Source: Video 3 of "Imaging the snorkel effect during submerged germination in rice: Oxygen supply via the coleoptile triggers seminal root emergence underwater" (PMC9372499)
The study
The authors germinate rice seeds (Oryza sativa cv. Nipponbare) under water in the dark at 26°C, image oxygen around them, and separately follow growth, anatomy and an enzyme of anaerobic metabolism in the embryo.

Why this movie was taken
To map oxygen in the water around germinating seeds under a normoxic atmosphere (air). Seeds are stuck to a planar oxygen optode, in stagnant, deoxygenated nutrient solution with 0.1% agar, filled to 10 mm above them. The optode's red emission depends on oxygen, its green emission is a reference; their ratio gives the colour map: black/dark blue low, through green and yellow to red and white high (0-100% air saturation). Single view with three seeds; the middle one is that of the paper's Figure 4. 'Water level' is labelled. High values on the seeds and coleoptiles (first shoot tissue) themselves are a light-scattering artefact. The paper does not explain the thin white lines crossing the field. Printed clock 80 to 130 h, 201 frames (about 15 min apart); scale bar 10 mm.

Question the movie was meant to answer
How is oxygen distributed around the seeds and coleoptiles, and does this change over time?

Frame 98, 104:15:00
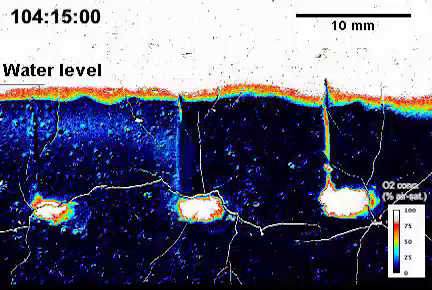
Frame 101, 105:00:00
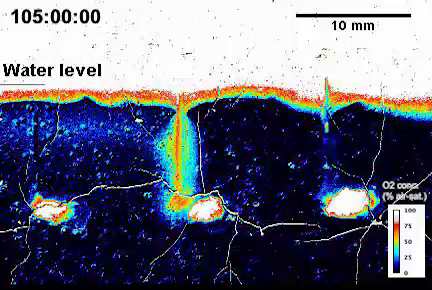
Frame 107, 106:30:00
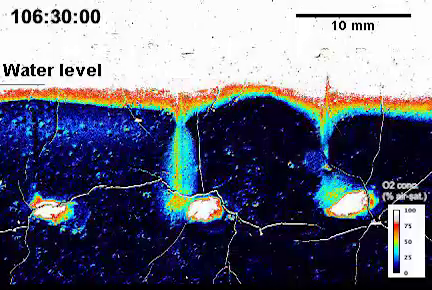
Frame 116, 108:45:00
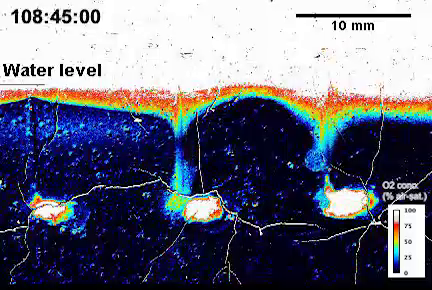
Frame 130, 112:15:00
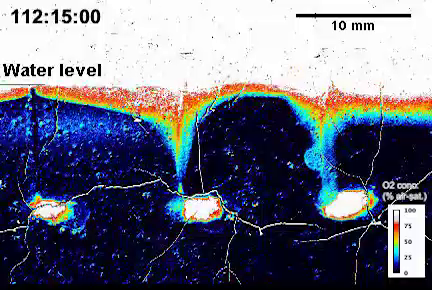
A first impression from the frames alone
Oxygen release has two phases: a whole-shaft burst that fades over hours, then a slow funnel descending from the surface. Frames: in both seedlings a broad halo appears along the submerged shaft within 15-45 min. It then fades from the top, leaving a pool near the embryo cut off by nearly anoxic water. Only later does a surface-connected funnel advance down the shaft at about 1 mm/h. A simple open snorkel should give a stable profile, highest at the top. Inference: the first phase may be a one-time gas refill. Fermenting tissue that has used its oxygen could hold gas below atmospheric pressure, so opening the tip would draw air in by bulk flow. The charge is then respired, and the later funnel is diffusive supply growing as gas space or wall leakiness develops. Reviving respiration, partial re-flooding of the cavity, or an air film between shoot and sensor are alternatives. Snorkel supply is expected; this sequence in two seedlings 8 h apart is not explained by the background.

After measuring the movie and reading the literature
Rice shoots leak oxygen in two waves
In two of three drowned rice seedlings that reached air, oxygen first leaked along the whole shoot, then faded first near the water surface, and hours later a second oxygen-rich zone crept down the shoot from the surface; why this happens was not tested.

What could not be tested comes first: nothing here measures oxygen inside the shoot, respiration, microbes or coleoptile splitting, so the cause is inference. The sequence itself appears in two of three seedlings in one container.

A rice seedling germinating under water sends up a hollow coleoptile, and when its tip reaches air the paper reports a transient oxygen burst at the embryo. Along the shaft there is more. I inverted the colour map and measured the shaft and the water beside it. In the middle seedling, flank water rises from 1-8% to 30-43% by about 105 h; in the left, from 3-18% to 32-62% by 113 h. A low-oxygen band then moves down at 0.72 and 0.52 mm/h above a still-oxygenated pool. A funnel from the surface follows at about 0.6-0.7 mm/h, not 1 mm/h, far deeper than the oxic layer in shoot-free water (6.8 against 0.8 mm, middle; 6.1 against 2.9 mm, left).

Several measurements go against a tidy story. The right seedling lacks the sequence. Top-first fading is robust on the middle shaft (rank correlation 0.98-1.00), but the left seedling fades partly all at once and one flank shows no order. Its funnel never reaches the seed. Oxygen returns beside the embryo late only in the middle seedling (36% at 130 h). The surface layer also deepens by itself.

The one-time gas refill fits poorly. By my estimate a full lumen lasts 6-88 minutes, whereas halos last hours. In the left seedling the lower shaft re-brightens, from 19-20% to 36-39%, while water above stays low, so it was resupplied. An open lumen could do this easily.

My preferred account, about 40% likely, is continuous supply with a changing wall leak: suppressed by reviving respiration, later restored by ageing, splitting and leaf emergence. Quoted cell-death timing and tip browning (PMC9597502) are compatible. Microbial consumption, flooding of the upper lumen and sensor-distance changes remain open.

All seven figures were viewed. Figure 4E-F shows the gap and funnel uncommented, and the plot stops at 115 h. What is left as new is their order and timing along the shaft. Searches found no other report, within open papers only. Internal oxygen sensing in sterile seedlings would decide.

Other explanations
(1) One-time gas refill, sub-atmospheric or not, as the source of all of phase 1 (about 7%). For: whole-shaft onset within 15-45 min; a refill at the first instant stays possible. Against: across assumed lumen radii 0.125-0.25 mm and 25-45% saturation, a full lumen lasts 6-88 min, while halos last 3-8 h (middle) and up to 11 h (left); 1 of 3 seedlings re-pulses. The budget assumes steady radial loss and leaves out respiration, which would shorten it.

(2) Aerobic microbes on shaft exudates as the moving sink, later running out (about 22%). For: the sharp, cusped surface boundary implies strong consumption in the water, relaxing later; seeds surface-sterilised, axenic not claimed. Against: no cells visible; the left re-pulse is local. Untested.

(3) Water entering from the top with gas trapped below (about 15%). For: descending band and flat-bottomed left funnel in frame 178. Against: a trapped pocket should empty within about 1.5 h by the same budget, but the pool lasts hours and, in 1 seedling, re-brightens.

(4) Changing shoot-to-sensor distance or a sensor-side gas film (about 13%). For: the white seed outline shrinks at bursts (966 to 625 px middle, 516 to 306 px left) and the right seed tilts. Fig. 1A shows one optode face and no side view, so distance is unmeasured. Against: water 0.5-1 mm beside the shaft shows burst, gap and funnel; references are flat.

Remainder (about 3%): other causes.

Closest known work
Nearest: PMC9372499 (source, opened). Same burst and halo; gap and funnel visible in Fig. 4E-F. What is left as new: the timing and order of gap and funnel along the shaft in 2 of 3 seedlings, the left re-pulse (1 of 3), and the return of oxygen at the middle embryo after the plot ends (1 of 3).

PMC9597502 (opened, passages): submerged rice coleoptiles moved to air senesce with tip browning, and the text describes splitting as the first leaf emerges; no oxygen measurement in the passages read.

PMC4495287 (opened, passages): planar optode of root leakage in rice at least three weeks old; same method, different organ and stage.

PMC9293169 (opened, passages): gas tracer in older, partly submerged rice supports diffusion and finds no evidence for the mass flow proposed by Raskin and Kende; not coleoptiles.

PMC13655446 and PMC4035344 (search openings only, not opened): root oxygen leakage. Kawai and Uchimiya 2000 not opened; known only through the source paper.

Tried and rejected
Display or lamp drift, image drift, duplicate frames: rejected. On-shaft scattering as the whole cause: rejected by flank measurements. Surface-layer thickening as the whole cause of the funnel: rejected. One-time refill as the source of all of phase 1: disfavoured. Right seedling as a third repeat: rejected; its fixed window gave a false funnel retreat because the shoot drifted, so row maxima were used. My own earlier claim that the embryo end is oxygenated twice: cut to 1 of 3. A single clean retreat front in the left seedling: not upheld. The oxycline jump at 101:15 (1.6 to 0.46 mm) is a separate earlier disturbance.

